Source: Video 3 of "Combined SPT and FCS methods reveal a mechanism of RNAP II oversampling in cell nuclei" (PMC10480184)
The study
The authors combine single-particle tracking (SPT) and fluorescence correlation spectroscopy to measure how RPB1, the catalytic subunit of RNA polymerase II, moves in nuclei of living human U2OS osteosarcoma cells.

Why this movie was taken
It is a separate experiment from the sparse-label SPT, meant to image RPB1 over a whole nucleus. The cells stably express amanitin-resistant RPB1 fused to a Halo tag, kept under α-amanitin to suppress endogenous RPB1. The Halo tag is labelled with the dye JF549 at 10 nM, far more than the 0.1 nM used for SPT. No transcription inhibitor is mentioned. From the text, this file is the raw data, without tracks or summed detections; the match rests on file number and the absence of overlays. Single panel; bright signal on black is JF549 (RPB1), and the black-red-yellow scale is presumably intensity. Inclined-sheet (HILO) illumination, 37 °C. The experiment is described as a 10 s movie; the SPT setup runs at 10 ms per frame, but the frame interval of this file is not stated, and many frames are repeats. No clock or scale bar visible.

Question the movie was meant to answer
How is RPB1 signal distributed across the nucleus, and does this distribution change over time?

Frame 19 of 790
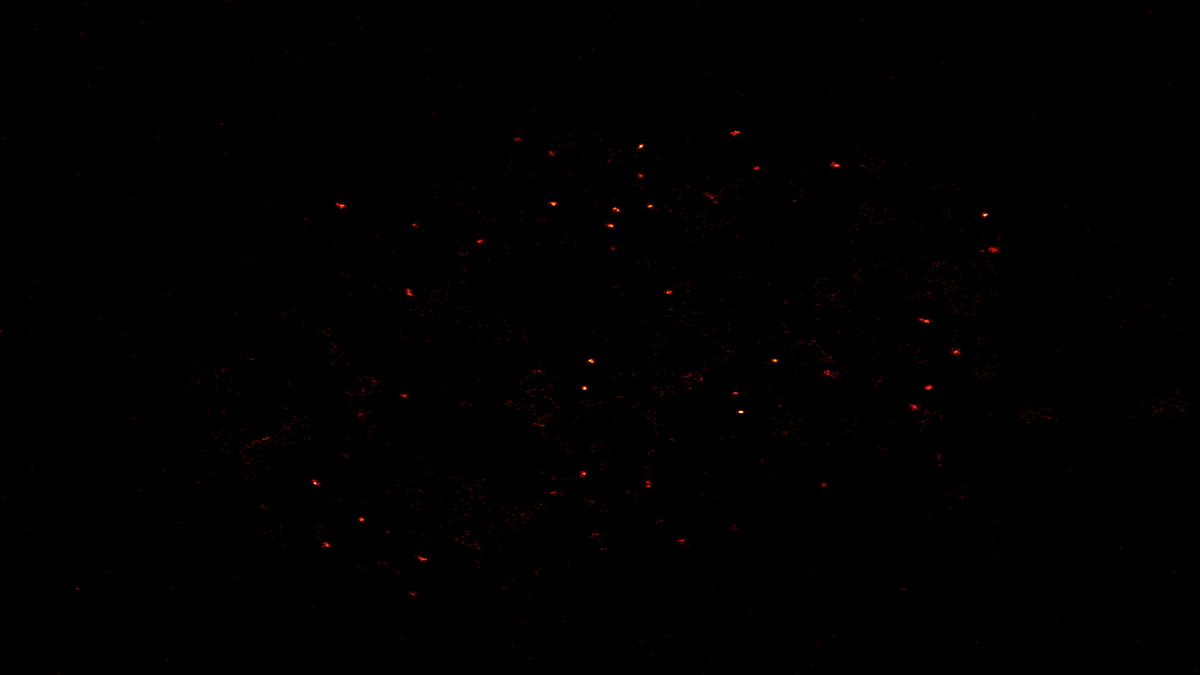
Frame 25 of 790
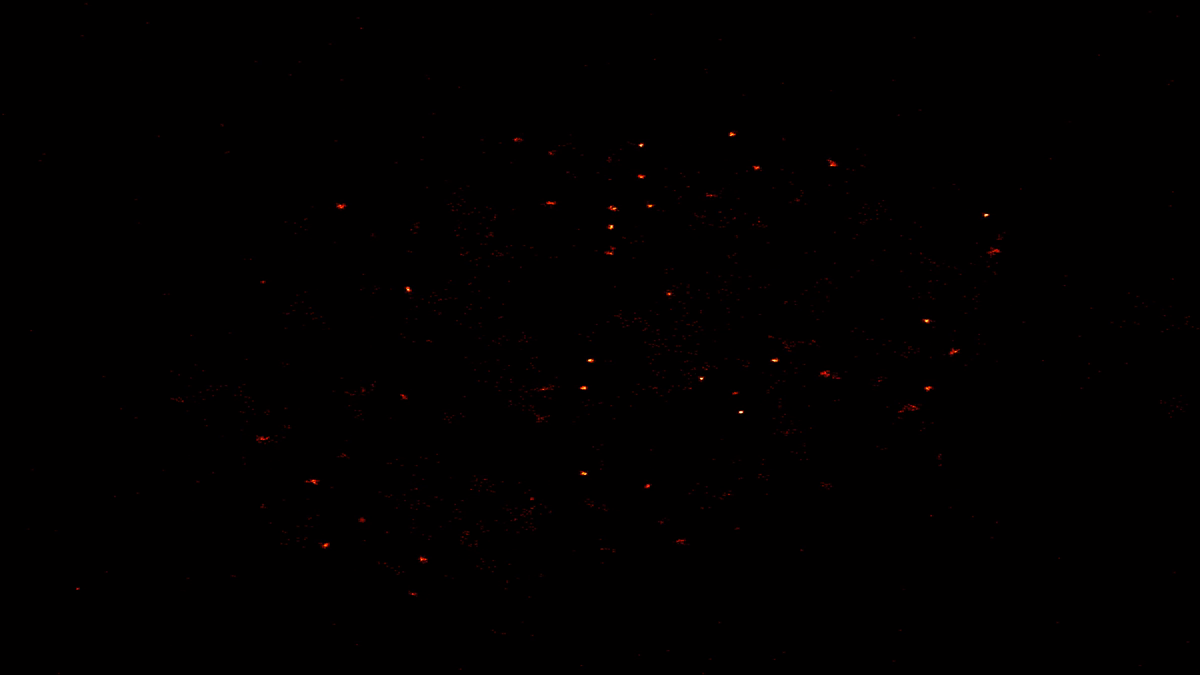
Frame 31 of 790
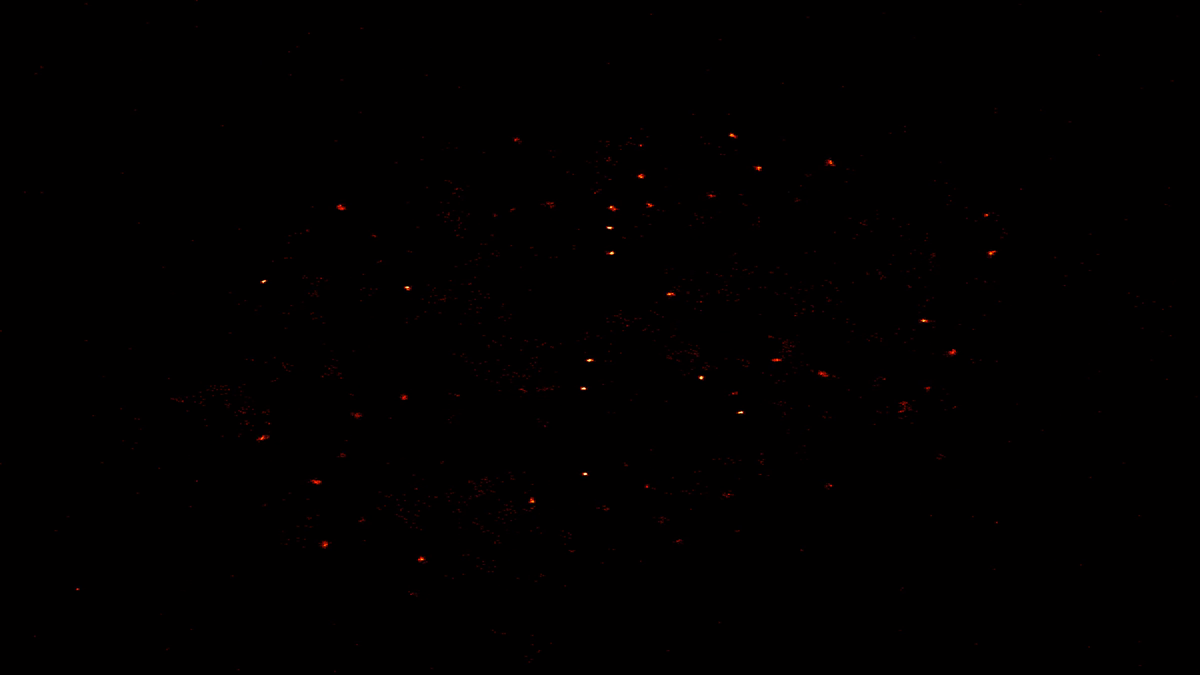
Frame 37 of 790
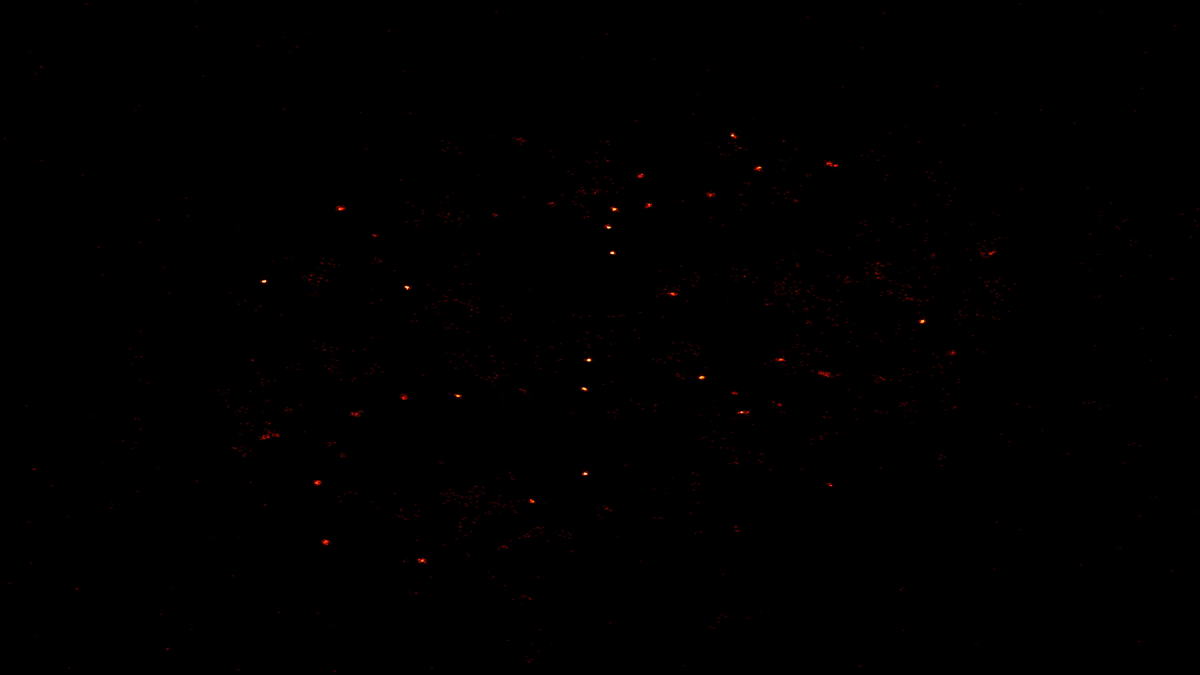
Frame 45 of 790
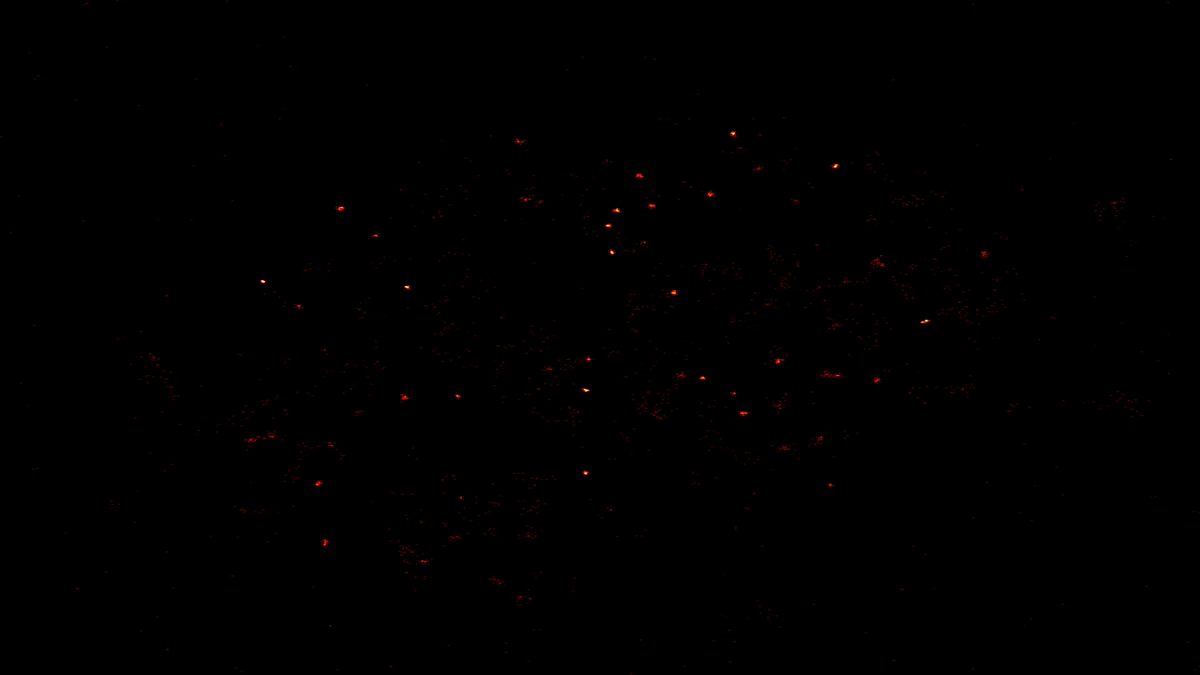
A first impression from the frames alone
One upper-edge site lights up with RPB1 in several separate bouts. Seen: a focus occupies this site in frames 19-57, is not evident around 61-91, leaves a faint dot at 95, and is clear again from 101 to 145. It is lost around 155-172, faint at 180-189, strong at 206-231, weak or absent near 257, and present again from 261 to 317, always within about a focus width or two of the same place relative to its upper neighbour. The notes treat these as separate events, and the summary finds no overall excess of return (8 of 49 against about 6 expected). A pooled test of that kind could miss one unusual site with several returns. Inference: this could be one gene or cluster that recaptures polymerases, or one bound polymerase whose dye goes dark or whose locus leaves the thin illuminated sheet. Known: RPB1 can cluster transiently, and dyes can enter long dark states.

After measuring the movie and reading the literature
One nuclear spot shows RPB1 several separate times
In one human nucleus, a patch about 300 nm wide lights up with labelled RNA polymerase II in at least five separate bouts, and one of those returns starts too far from where the signal last sat to be easily explained by the same polymerase blinking, but the movie cannot prove that new polymerases arrived.

The tests that would decide this, two-colour labelling and JF549-histone dark times, are not in the data. What follows concerns one site in one nucleus.

RNA polymerase II binds chromatin for a while and leaves; whether the same small patch is refilled matters for how genes are fed. The first reader saw one focus near the top of a U2OS nucleus come and go beside a neighbour. That is real: it is lit in frames 1-57, 97-149, 193-231, 263-273 and 287-335, then again up to 527. The movie itself is a sharpened rolling average over about ten frames, so I checked Movie 4, the same cell with about five raw frames per file frame. Two gaps, 65-87 and 155-173, are dark there. Two 'faint' gaps and frames 490-498 are not, so the number of bouts partly reflects the processing.

Are these returns of one molecule? Six of seven jumps across gaps are 38 to 125 nm, mostly what a bound spot does anyway. The seventh, between bouts two and three, is 286 nm; none of 764 pairs from eight other spots, the upper neighbour included, moved that far, the largest being 264 nm. Raw frames give 299 nm for the same step. Against this, bout three then drifts 153 nm back towards the old place, so an unusually mobile locus remains possible. Brightness is mostly below one dye's level, which argues against a dense cluster.

Is the site special? Five or six bouts within 250 nm are rare under random placement (P 0.006, below 0.002 and 0.040 at three thresholds), but three other sites have more bouts and the site was picked by eye. Returns exceed chance across the nucleus: 13 of 104 ends against 1.7, mostly after short gaps, as blinking gives. Long-gap returns are the one distinctive feature: 4 of 6 ends here against 5 of 104 elsewhere, or 16 of 125 when the three busy sites are included.

I favour at least two RPB1 molecules binding in turn within about 300 nm, mixed with dimming of the same dye (55%). One molecule going dark or out of focus is next (25%). A gene that recaptures polymerases is untested.

The source paper already reports spots that appear and disappear and regions visited more often, shown as a sum in Fig. 6C, without a single-site history or dye control. Pol II clusters, transient or gene-bound, are well known. This is one example of a known kind.

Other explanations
1. One bound molecule with dark states or focus loss throughout, about 25%. For: most jumps are within bound-spot motion; short-gap returns (12-26 file frames) occur elsewhere, 9 of 104 against 0.4 by chance; rhodamine dark states and slow spontaneous return are described. Against: the 286-299 nm jump; long gaps are rarer elsewhere. It needs one unusually large locus move during the dark gap, which is not excluded. The light sheet is 4-6 µm thick, so leaving the focal depth is likelier than leaving the sheet.

2. A gene or cluster that actively recaptures polymerases, about 10%. For: excess over random placement, 4 of 6 long-gap returns. Against: no locus marker, scattered positions, about one dye's brightness, and three other sites with more bouts.

3. Chance neighbours plus the rendering, about 10%. For: raw signal persists in two 'faint' gaps and in 490-498, so some bouts are cut by the processing. Against: two raw-dark gaps and the random-placement test.

4. Camera fixed pattern here, under 2%: site dark after frame 530. Not settled for (652,485) and (828,485), which stay active late.

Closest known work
Nearest: PMC10480184 (opened; source). Same cell and the same class of event, repeatedly visited regions shown as a sum. Left as new: the timing at one site, the raw-dark gaps and the 286-299 nm jump in one gap.
PMC4929003 (opened, passages): β-actin Pol II clusters lasting about 8 s, Dendra2 blinking modelled. Differs: many molecules and a marked gene; here about one dye and no marker.
PMC5080603 (opened, passages): endogenous Pol II clusters, short-lived, stable under flavopiridol or DRB.
PMC13004947 (opened, passages): in fly embryos a single Pol II cluster stays with an active gene through transcription. Differs: bulk eGFP-RPB1 clusters on a minutes scale.
PMC8269275 (opened, passages; review): transient RPB1 clusters in U2OS by tcPALM.
PMC9531946 (opened, passages): rhodamine dark states and spontaneous reactivation, mainly JFX650; no JF549 gap times found.
PMC11301680 (opened, passages): TMR-HaloTag switches between bright and dark; not JF549.
PMC4095940 and PMC4974459 (abstracts only): P-TEFb oversampling; polymerase convoys at an HIV-1 reporter.

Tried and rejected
Uniqueness by bout count: rejected. (652,485) has 9 bouts, (369,235) 7, (828,485) 6, against 5-6 here; at the strict threshold the upper neighbour fragments into 7. Two of these stay active late and may be background or camera pattern; unsettled.
'No overall excess of return' (first reader's summary): rejected. 13 of 104 ends elsewhere against 1.7±1.3; with the three busy sites included 26 of 125 against 3.0±1.6.
Strict return to one point: rejected for 1 of 7 gaps.
Upper neighbour as drift reference: weak; over its whole trace its rms displacement is 340 nm at 250 frames because it merges with a spot near x 664. Cut at frame 349 it serves as a control (max 249 nm).
First control set for the jump had 4 long-lived spots (0 of 455) and left out more mobile ones; widened to 8 spots (0 of 764, but 15 pairs at 200 nm or more). Pairs overlap in time, so they are not independent.
First raw trace with a tight annulus was contaminated by neighbours and matched at only 0.71; repeated with control discs.
Counting dyes by brightness: frames 117-149 at 25.4 against 21-22 do not establish two dyes.
Whole-image registration of Movie 4 to Movie 3 correlated at only 0.34; spot traces match at up to 0.98, but only 0.33 at (649,487).

